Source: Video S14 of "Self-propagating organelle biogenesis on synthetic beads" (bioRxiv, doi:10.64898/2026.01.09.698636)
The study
The authors inject synthetic beads that capture one chosen centrosome assembly protein into living early Drosophila embryos, where nuclei and centrosomes go through rapid, near-synchronous cycles in a shared cytoplasm. They film how the beads behave compared with the embryo's own centrosomes.

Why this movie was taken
It is one of a set testing individual centriole assembly proteins; this one tests Sas-6. Anti-GFP-Nanobody beads (1 µm, magnetic) were injected with mRNA encoding GFP-Sas-6, used to reach higher levels than the transgenes give. A magnet drew the beads to the embryo cortex. Green: GFP-Sas-6, which the beads bind. Magenta: microtubules (Jupiter-mCherry); beads can also be weakly autofluorescent in this channel. Single panel; the black asterisk is not explained for this movie, but in related movies it marks the bead the view stays centred on. Images are probably maximum projections of confocal stacks (general methods). Clock in min:s, 00:00 to 30:30, about 30 s per frame judging by the frame count; 00:00 is about 30-60 min after injection. Scale bar 5 µm.

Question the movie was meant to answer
What, if anything, happens to microtubules at and around beads carrying GFP-Sas-6 over time?

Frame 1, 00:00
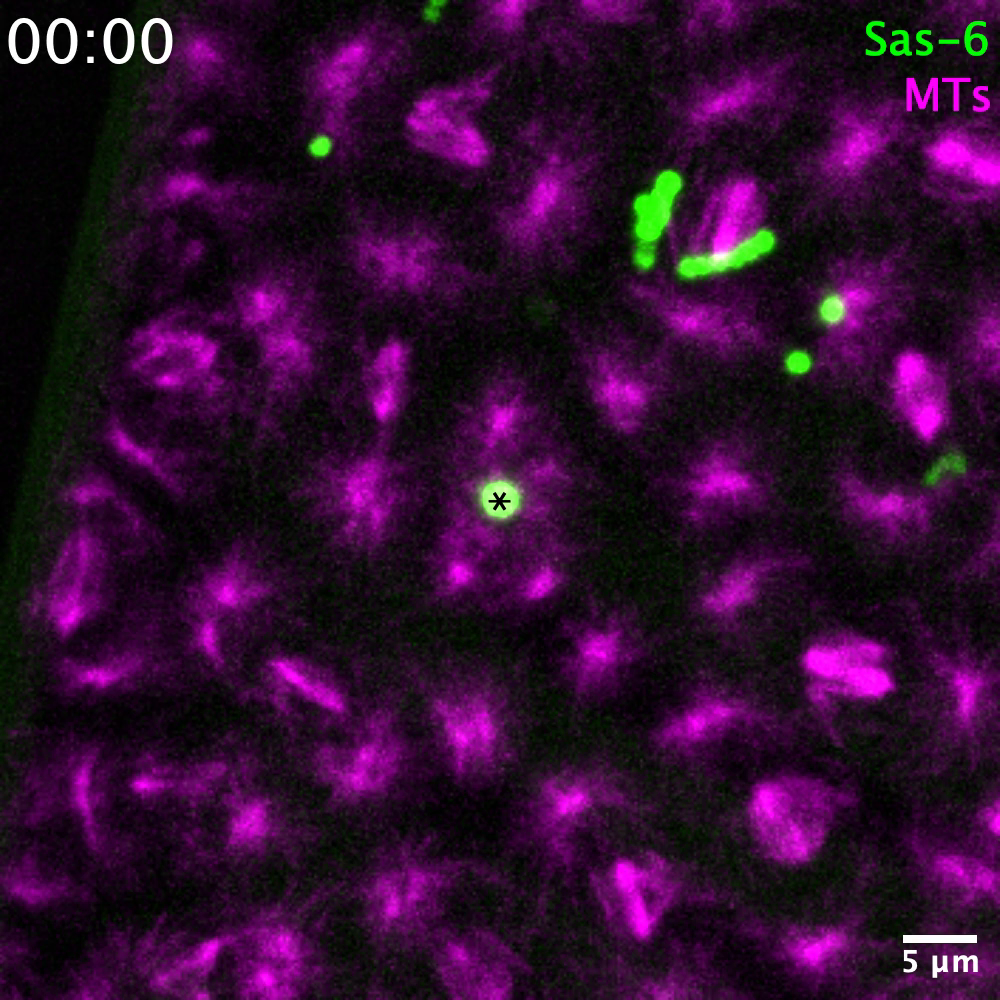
The early fly embryo is a syncytium: its nuclei share one cytoplasm, and centrosomes organise microtubules into asters in interphase and spindles in mitosis. Sas-6 normally builds the cartwheel, the ninefold scaffold of a new centriole. Microtubule nucleation comes later, once centrioles recruit pericentriolar material carrying γ-tubulin complexes. The experiment asks whether Sas-6 concentrated on an artificial surface can start enough of that pathway to organise microtubules.

All the beads have captured GFP-Sas-6, but they differ in their microtubules. The marked bead carries Jupiter signal over its surface and sits inside a patchy microtubule cloud that reaches three compact foci about 5-6 µm away. Whether the bead or the foci made that cloud cannot yet be told. A second single bead lies against an aster-like array, while its close neighbour has almost none. Of two bead chains, probably held together magnetically, one meets the end of a spindle-like bundle, which it may have nucleated or simply contacted.

Elsewhere, compact bundles lie between broad, diffuse asters, as expected of central spindles between telophase daughters, so the embryo is probably leaving mitosis. Whether beads keep their arrays through the cycle will separate nucleation from chance contact.

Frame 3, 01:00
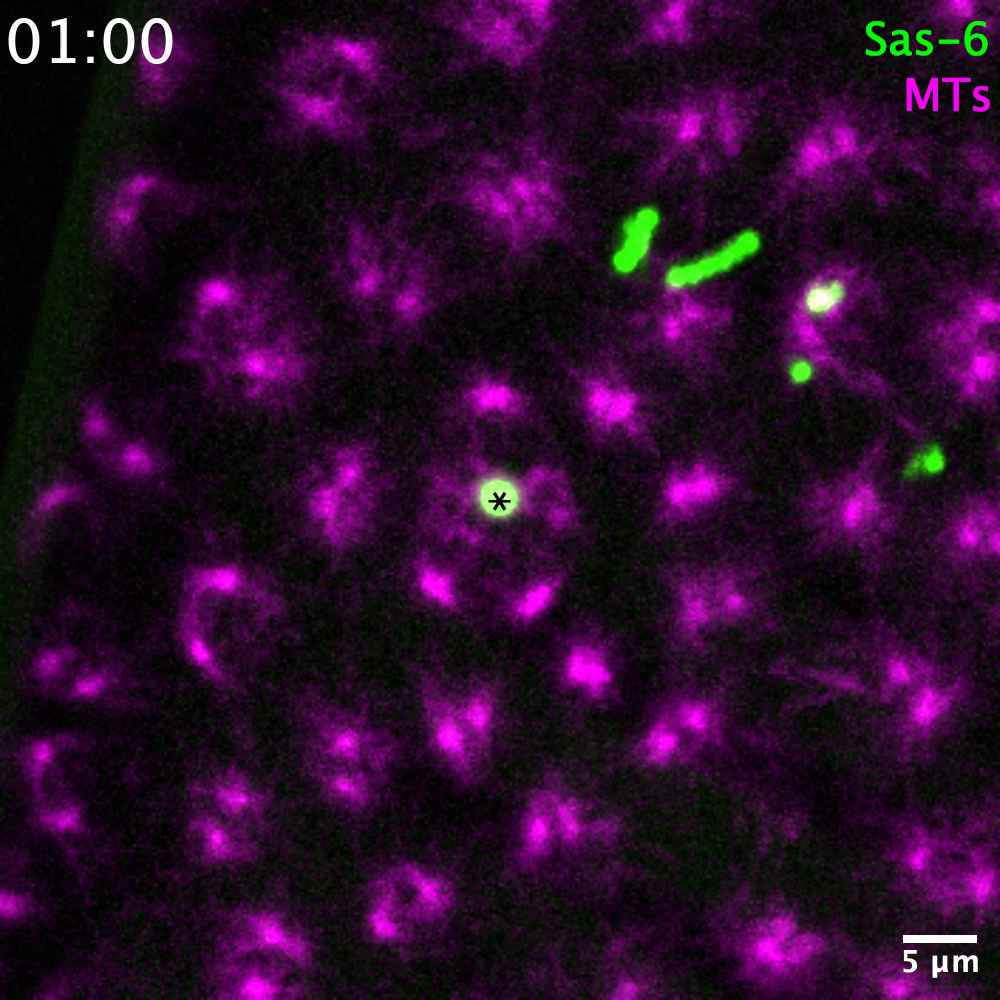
The embryo is leaving mitosis. The compact bundles thin within 30 s and are nearly all gone by 01:00, as expected of central spindles disassembling at telophase. Meanwhile many single asters resolve into two bright foci, some flanking dark round spaces that are probably re-forming nuclei, so centrosome pairs are separating for the next cycle.

The bundle at the bead chain vanished with the others and left no obvious aster on the beads, so it was probably a central spindle touching the chain. The second single bead keeps its microtubules, with stronger overlapping Jupiter signal and a strand trailing toward a fading bundle. It may be nucleating them or holding an embryonic centrosome; its newly elongated outline could be a second bead.

Around the marked bead, the three foci brighten but stay several micrometres away. The cloud between them breaks into clumps and short strands, some touching the bead, so the bead is now a candidate source of its own microtubules, although the foci could still supply them.

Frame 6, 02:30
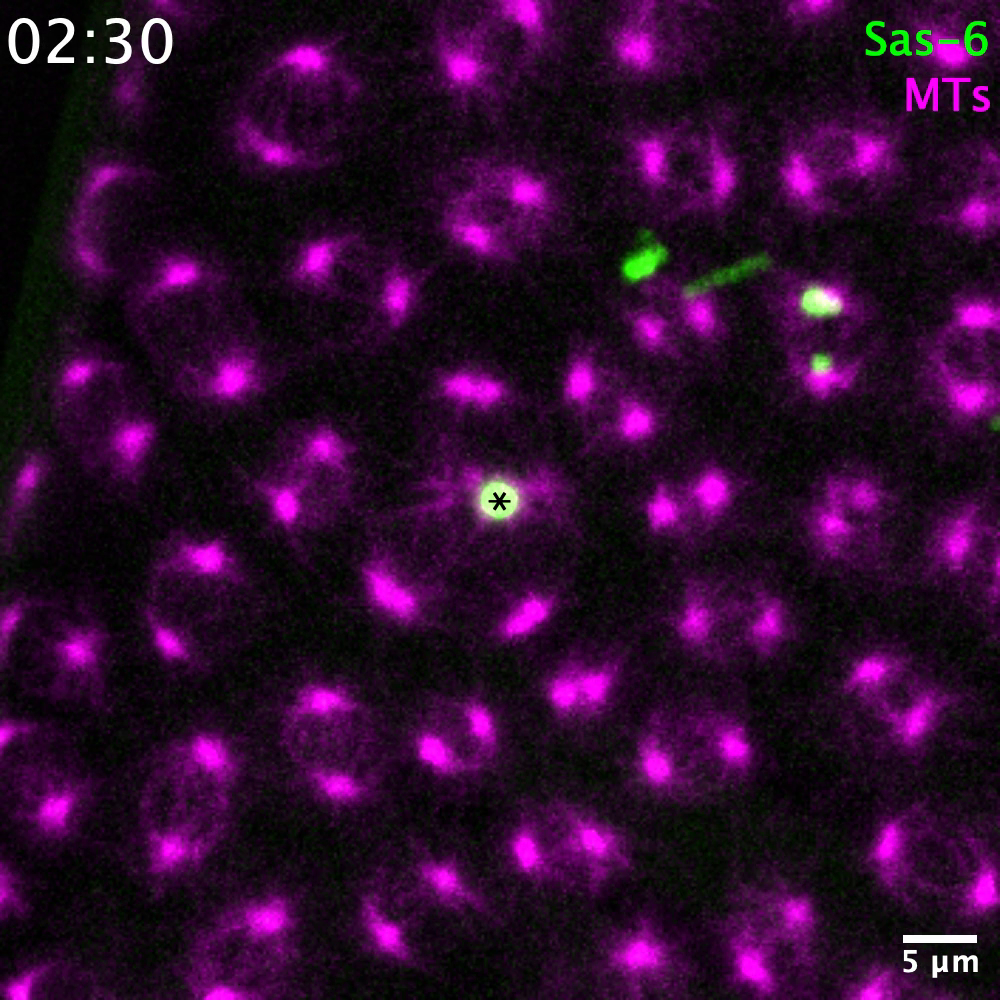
The embryo is in early interphase, probably moving toward the next mitosis. Centrosome pairs migrate to opposite sides of the growing dark spaces that are probably nuclei, and their microtubule foci brighten and sharpen as the surrounding haze thins. Maturing centrosomes recruiting more pericentriolar material would explain this, though γ-tubulin is not labelled.

The marked bead now organises microtubules. As the cloud clears, strands remain that converge on the bead, mostly to its left and right, reaching up to about 5 µm; just outside its surface Jupiter is more than twice the level in the nearby cytoplasm. Convergence on the bead, with darker cytoplasm between it and its neighbours, favours nucleation or anchoring at its surface over stray centrosomal microtubules. The three foci around it elongate, as if each is about to split.

The second bead keeps its strong array, while its formerly bare neighbour now abuts a bright focus across a dark space; it may have met an embryonic centrosome. The chains, fading probably as they leave focus, still lack asters, so captured Sas-6 alone does not guarantee activity.

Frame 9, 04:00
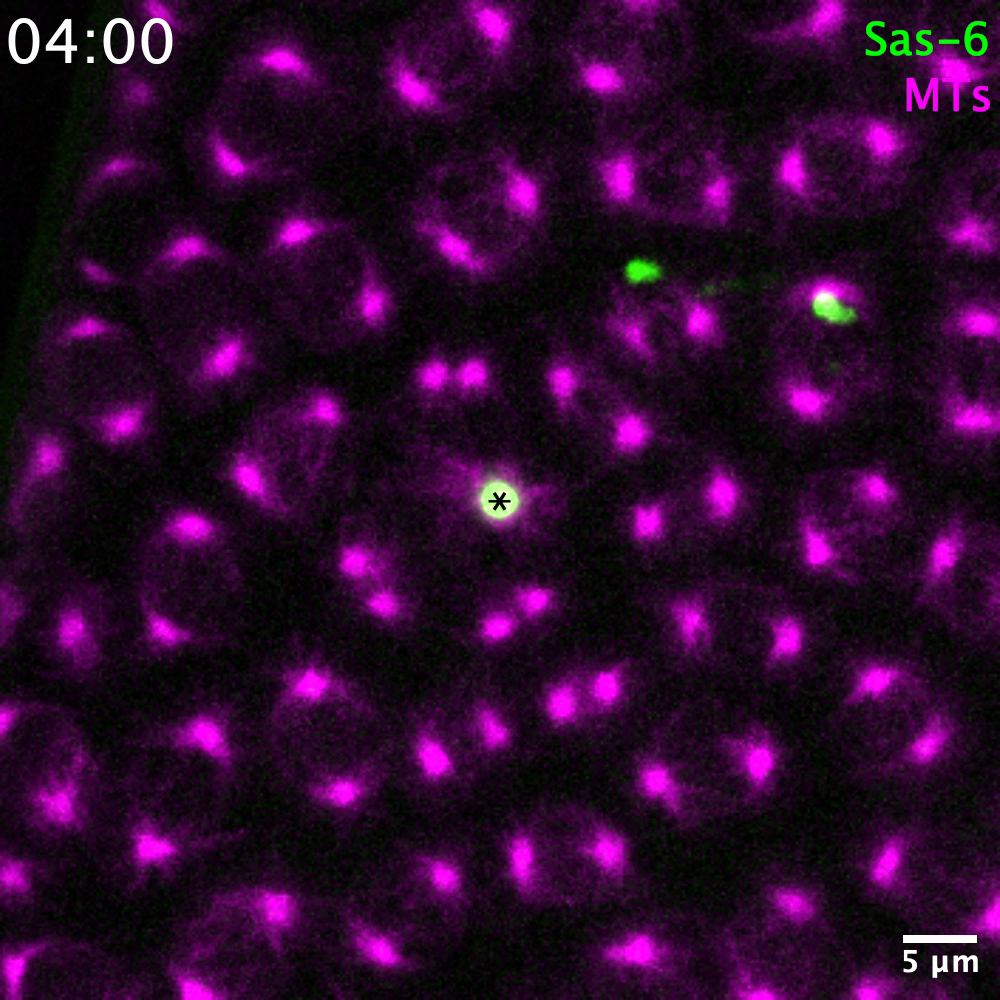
Interphase continues, with centrosome pairs at opposite sides of enlarging dark spaces, probably nuclei. Around the marked bead, each of the three neighbouring foci resolves into two by 04:00, so each was an unseparated pair. With similar pairs just beyond them there are about seven. Their members are only about 2.5-3.5 µm apart with no nuclear space between them, against roughly 7 µm for pairs flanking nuclei, so they are probably free centrosomes without nuclei.

The bead keeps a lopsided aster as those pairs rearrange, with Jupiter outside its surface about three times the cytoplasmic level. An array that persists while its neighbours move is probably the bead's own, although it is broader and dimmer than a centrosome's focus and the bead shows no splitting.

The second bead now partly overlaps a bright focus opposite another about 7 µm away, the geometry of a native pair. Its neighbour fades, probably out of focus, while the focus it touched persists. Both arrays are therefore probably embryonic centrosomes, though the second bead may contribute to its own. The remaining chain beads still lack asters.

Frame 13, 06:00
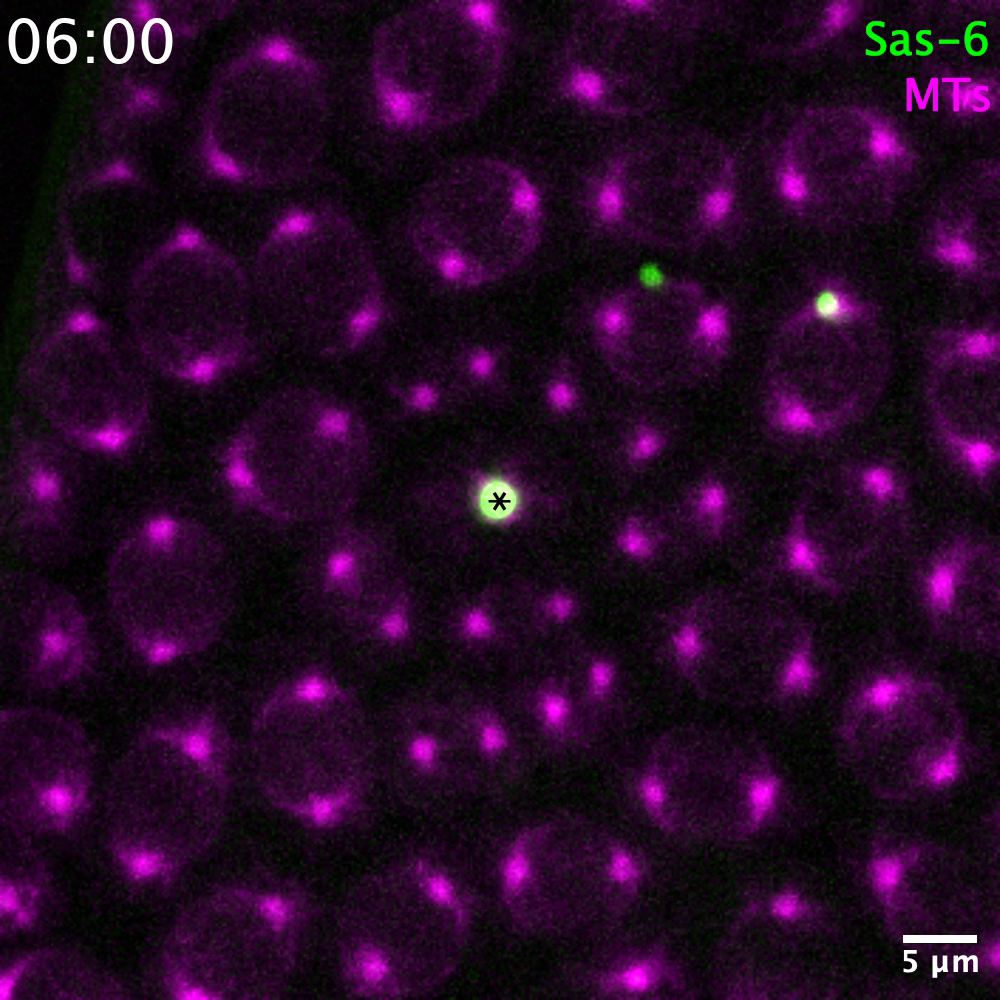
The embryo is still in interphase and probably nearing mitosis. The nuclei have grown to about 8-9 µm, round and evenly outlined by microtubules, while the embryonic asters have shrunk to smaller, dimmer foci. No spindles have formed. Lower microtubule nucleation at the centrosomes would explain the shrinkage, though a focus shift could contribute.

The closely spaced pairs around the marked bead have separated to about 4.5-6 µm. Faint haze lies between some partners, but none has the filled, rimmed disc of the neighbouring nuclei, so they are still best read as free centrosomes.

The marked bead loses most of its strands over the same two minutes: Jupiter just outside its surface falls by about half, leaving a tight halo. Its array therefore follows the same cytoplasmic cycle as the centrosomes. No compact focus has left it in this interphase.

The second bead stays at one pole of a nucleus, opposite a partner centrosome, so it is probably attached to a native centrosome. Its outline has become round again, perhaps because a second bead beside it left focus. A remnant of the first chain, at another nucleus's edge, carries GFP-Sas-6 but still has no aster.

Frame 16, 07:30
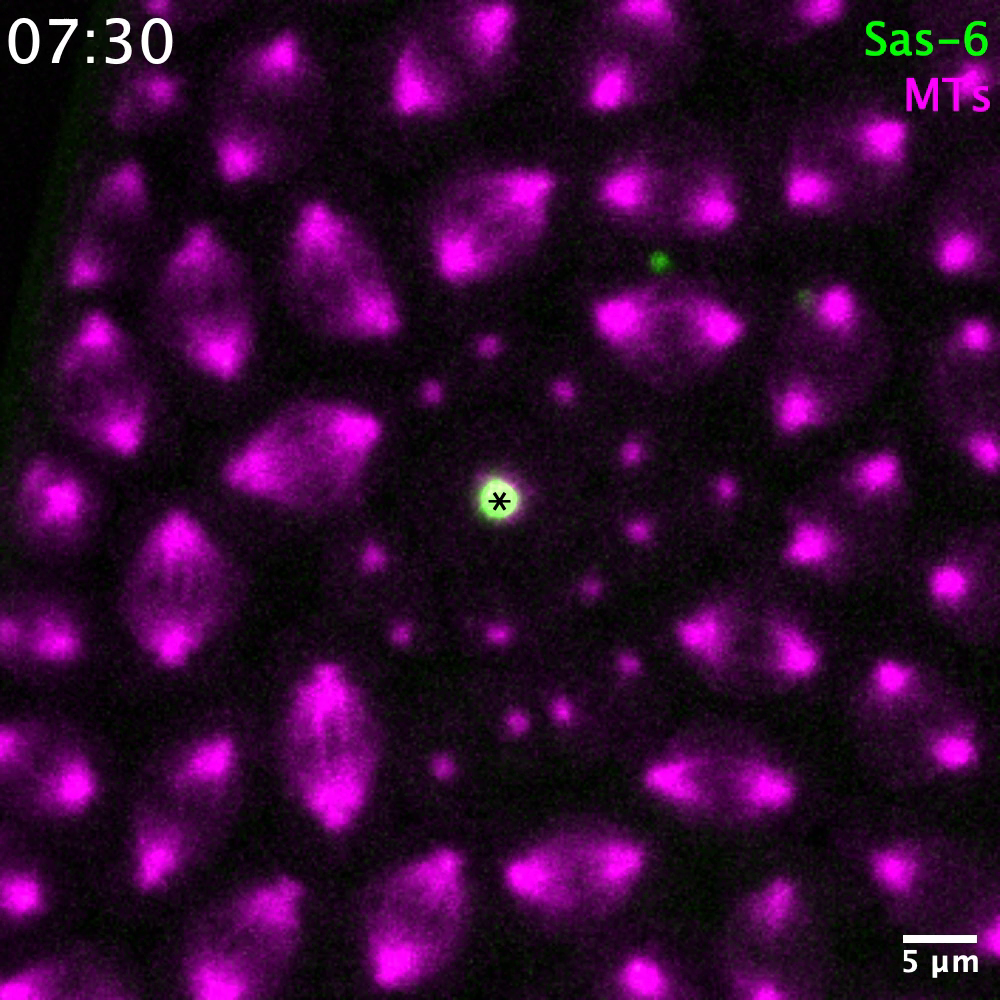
The nuclei enter mitosis. Their microtubule rims fade, probably as the nuclear envelopes become permeable, then the centrosomes flanking them brighten sharply by 07:00 and bipolar spindles fill in by 07:30. Nuclei to the left of and below the marked bead lead, while several on the far right still have two asters with little between them.

Around the marked bead, the ring of centrosomes does the opposite: the foci shrink and dim, several pairs spread farther apart, and none builds a spindle. This supports the reading that they lack nuclei. Chromatin signals such as Ran-GTP, known to promote spindle assembly, may explain the difference, though a deeper position could add to the dimming.

The marked bead likewise keeps only a tight Jupiter halo, with no clear aster or spindle, so the array it carried in interphase has been shut down along with those of the free centrosomes.

The second bead fades and separates by about 2 µm from a bright spindle pole, so most of its Jupiter signal belonged to that native centrosome. The chain remnant remains bare beside a spindle.

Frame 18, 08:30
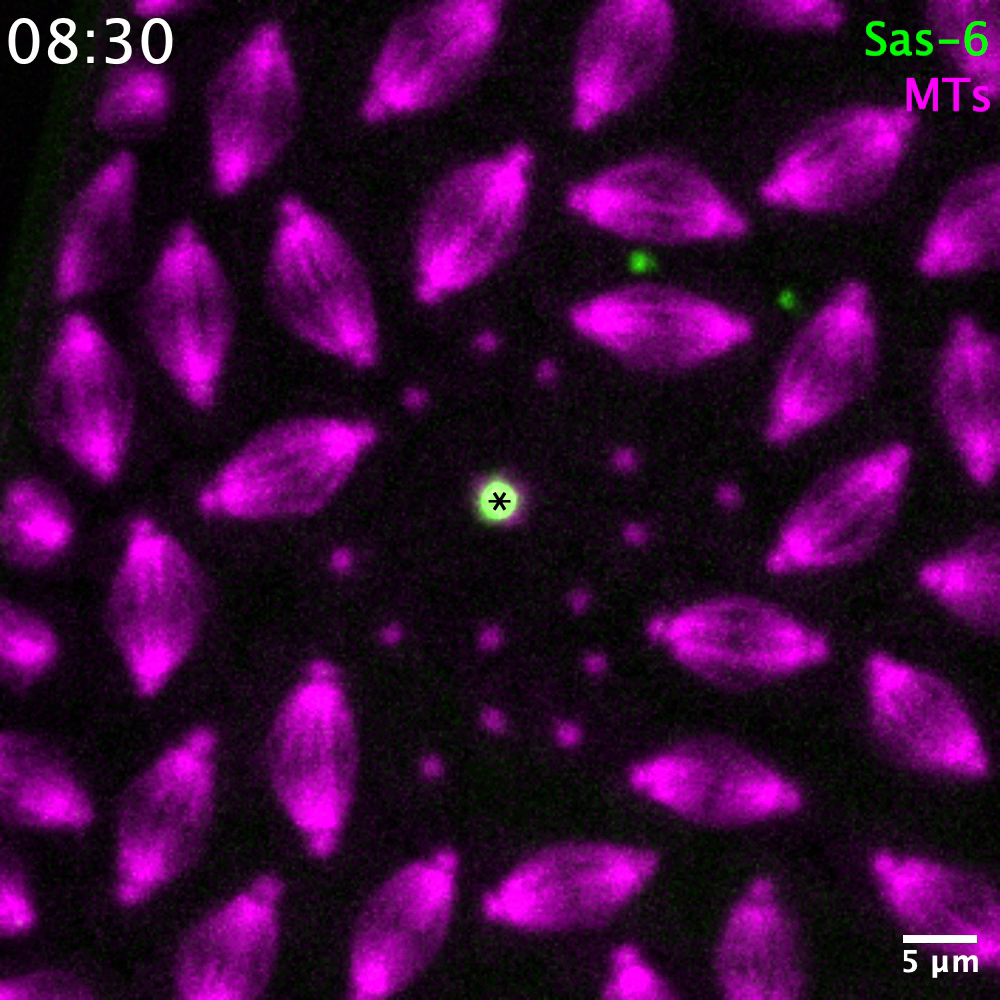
The embryo's nuclei have now all built spindles. The laggards on the far right, still two asters at 07:30, filled in by 08:00, so their delay was brief. Spindles lengthen from roughly 7-9 to 11-12 µm, longitudinal bundles appear, and the poles narrow. This looks like prometaphase maturing into metaphase; no anaphase separation is evident, though chromosomes are unlabelled.

In the spindle-free zone around the marked bead, about 14 centrosomes remain small, single foci. One lower pair spreads from about 3 to 5 µm with no microtubules bridging it, further evidence that these centrosomes lack nuclei.

The marked bead keeps its tight Jupiter halo but has no aster, so it organises little beyond its surface at this stage, if at all. No compact focus lies within about 6 µm of it.

The second bead is now about 4.5 µm from its former spindle pole and nearly bare of Jupiter, confirming that the strong array was the native centrosome's. The chain remnant also stays bare. Both carry less GFP-Sas-6 signal than the marked bead, perhaps because of focus or loading.

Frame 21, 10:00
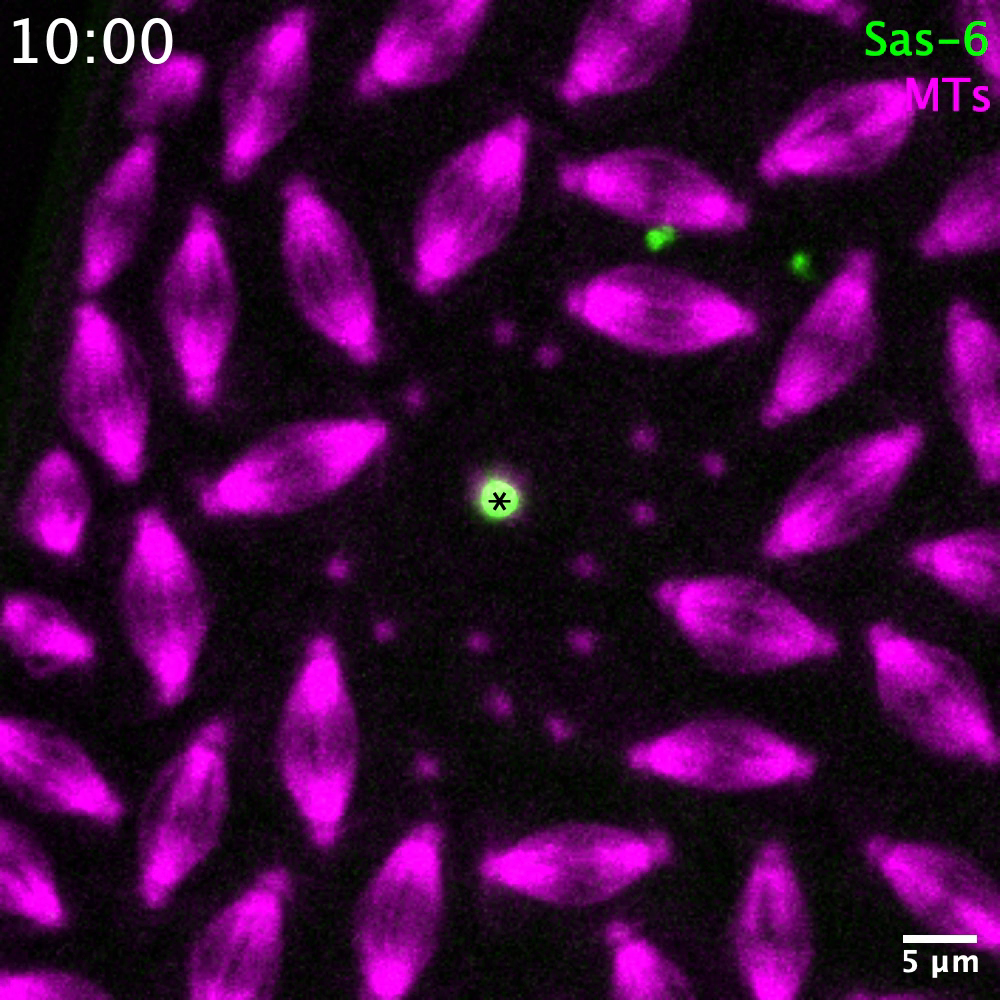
The embryo holds at metaphase: every nucleus keeps a bipolar spindle that lengthens only slightly, to about 12.5-13.5 µm, and several slim down, with small centrosomal knobs at their tips. This slow change suggests a near-steady balance of microtubule growth, loss and motor forces, probably until the anaphase-promoting complex triggers chromosome separation. No anaphase is evident.

The 14 free centrosomes persist as dim single foci without duplicating or building spindles. Several pairs draw slightly closer, one from about 7.5 to 5 µm, with no microtubules bridging them, so probably through cytoplasmic movement.

The marked bead still carries only a Jupiter halo, slightly thicker on one side but without rays. The chain remnant now touches a spindle's flank, yet gathers no Jupiter and does not bend the bundles toward itself, so contact with dense microtubules is not enough to make it a pole. Its GFP-Sas-6 signal rises and falls between frames, suggesting that focus explains some of its dimness. The second bead stays bare a few micrometres from its former pole.

